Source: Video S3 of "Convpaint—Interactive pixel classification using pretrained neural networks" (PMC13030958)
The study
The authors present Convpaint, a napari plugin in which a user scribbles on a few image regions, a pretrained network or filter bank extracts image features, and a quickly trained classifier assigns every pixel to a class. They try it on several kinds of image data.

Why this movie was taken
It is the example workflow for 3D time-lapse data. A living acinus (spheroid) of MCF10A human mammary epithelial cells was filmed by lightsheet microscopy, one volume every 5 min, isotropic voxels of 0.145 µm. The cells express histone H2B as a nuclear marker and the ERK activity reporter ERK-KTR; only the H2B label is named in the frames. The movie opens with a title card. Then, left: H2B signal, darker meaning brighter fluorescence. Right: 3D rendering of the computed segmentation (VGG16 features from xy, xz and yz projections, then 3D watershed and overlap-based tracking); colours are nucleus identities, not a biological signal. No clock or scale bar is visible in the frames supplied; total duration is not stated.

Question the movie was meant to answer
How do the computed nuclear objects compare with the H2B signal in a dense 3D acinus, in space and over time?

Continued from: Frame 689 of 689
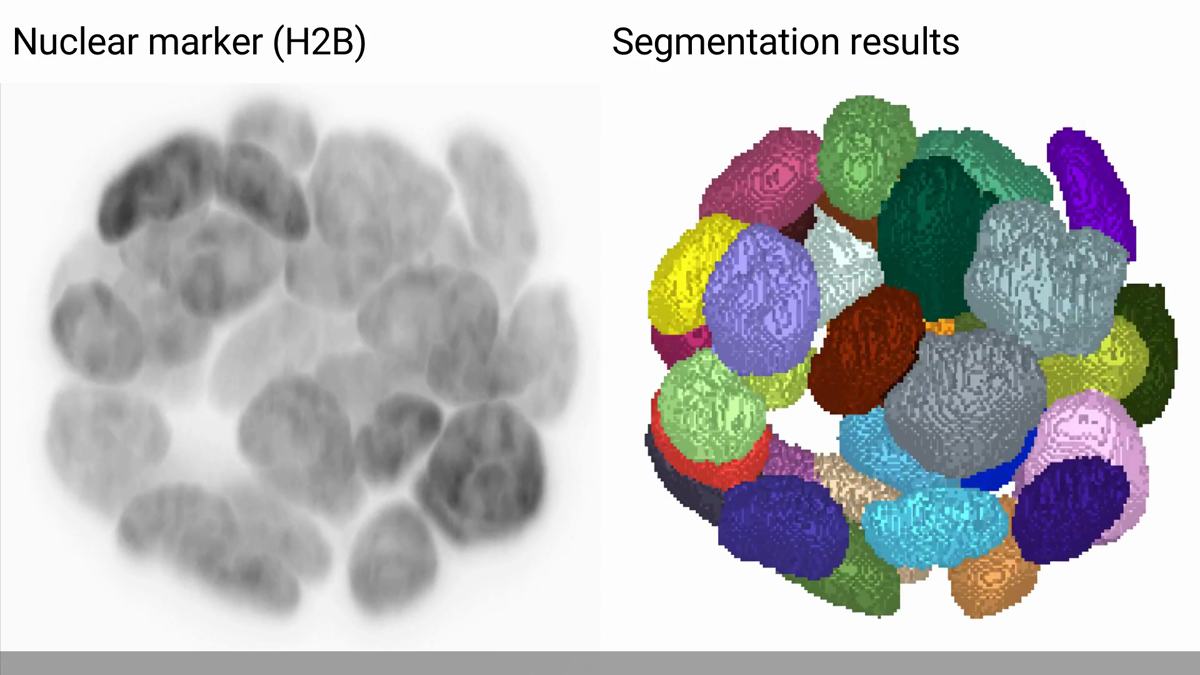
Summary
MCF10A epithelial cells form this acinus: a shell of at least 30 nuclei, nearly all interphase-looking, around a nucleus-poor interior that may be lumen or cytoplasm. Until frame 425, one fixed volume is sectioned, labelled and turned, so the nuclei do not move. Snapshots around frame 433, spanning 100 to 300 min, show marginal nuclei circulating by up to about 15 µm inside a ball about 46 µm wide, while two large near-face nuclei shift only about 4 µm.

One recording is then shown three times: from frames 499 and 547 at full speed, and from 595 to the end once at half speed. Within it the walls move in turn. First the rim and far wall drift clockwise by about 17 degrees while the near wall has no common turn (597–637). Then the near wall circulates counter-clockwise by a similar angle, as the far wall stalls and the brightest flank nucleus keeps climbing (637–689). A single rigid turn, with depth guessed from a sphere, explains little of this, so cells probably crawl on matrix and neighbours using actomyosin while junctions remodel. The ball widens by only about 3%, H2B fades by about a third throughout, and I saw no clear division or death. The run's elapsed time is not shown; if each of the 48 displayed steps is one 5 min volume, it lasts about 4 h.

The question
Partly. In space, isolated and rim nuclei match computed objects in position and shape, including pale ones (499, 593). Over time, most visible identities persist while neighbours change, and steps of about 0.5 µm are small beside nuclei roughly 10 µm long (595–689). The large near-wall object is the main doubt: smooth at 499, lobed by 627, it loses about a sixth of its projected area in one displayed step (645–647) and is lobed again by 661. Real nuclei rarely change so fast, so it probably reflects a misplaced boundary or a passing fusion with a neighbour. Hidden nuclei, projected H2B and the absence of overlaid sections or manual tracks prevent counting errors. Without a clear mitosis or apoptosis, the hardest cases remain untested.

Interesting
1. Walls that move in turn. Rim and far wall turn one way first; the near wall then turns the other way (637 versus 689). This could mean differently polarised cell groups slide past each other and that polarity spreads or switches between them. Fairly sure of the unequal motion, less of slippage, because depth is not shown. Test: fit rigid rotation to 3D centroids, map the residuals, then inhibit Rac or myosin II.

2. Nuclear deformation during migration. The brightest flank nucleus changes from compact and notched, about 11 by 7 µm, to long and curved, about 14 by 6 µm, perhaps because its cell stretches along the wall. Fairly sure of the projected change, unsure of the cause. Test: measure 3D shape and volume, image membrane and lamin A/C, and perturb contractility.

3. A nucleus inside the ring. It has smooth, streaked, uncollapsed chromatin (31–245), so its cell may survive in a second layer or bulge from the wall. Sure of its position, unsure of matrix contact or fate. Test: label membrane and laminin, add a caspase reporter, and follow its ERK-KTR pulses.

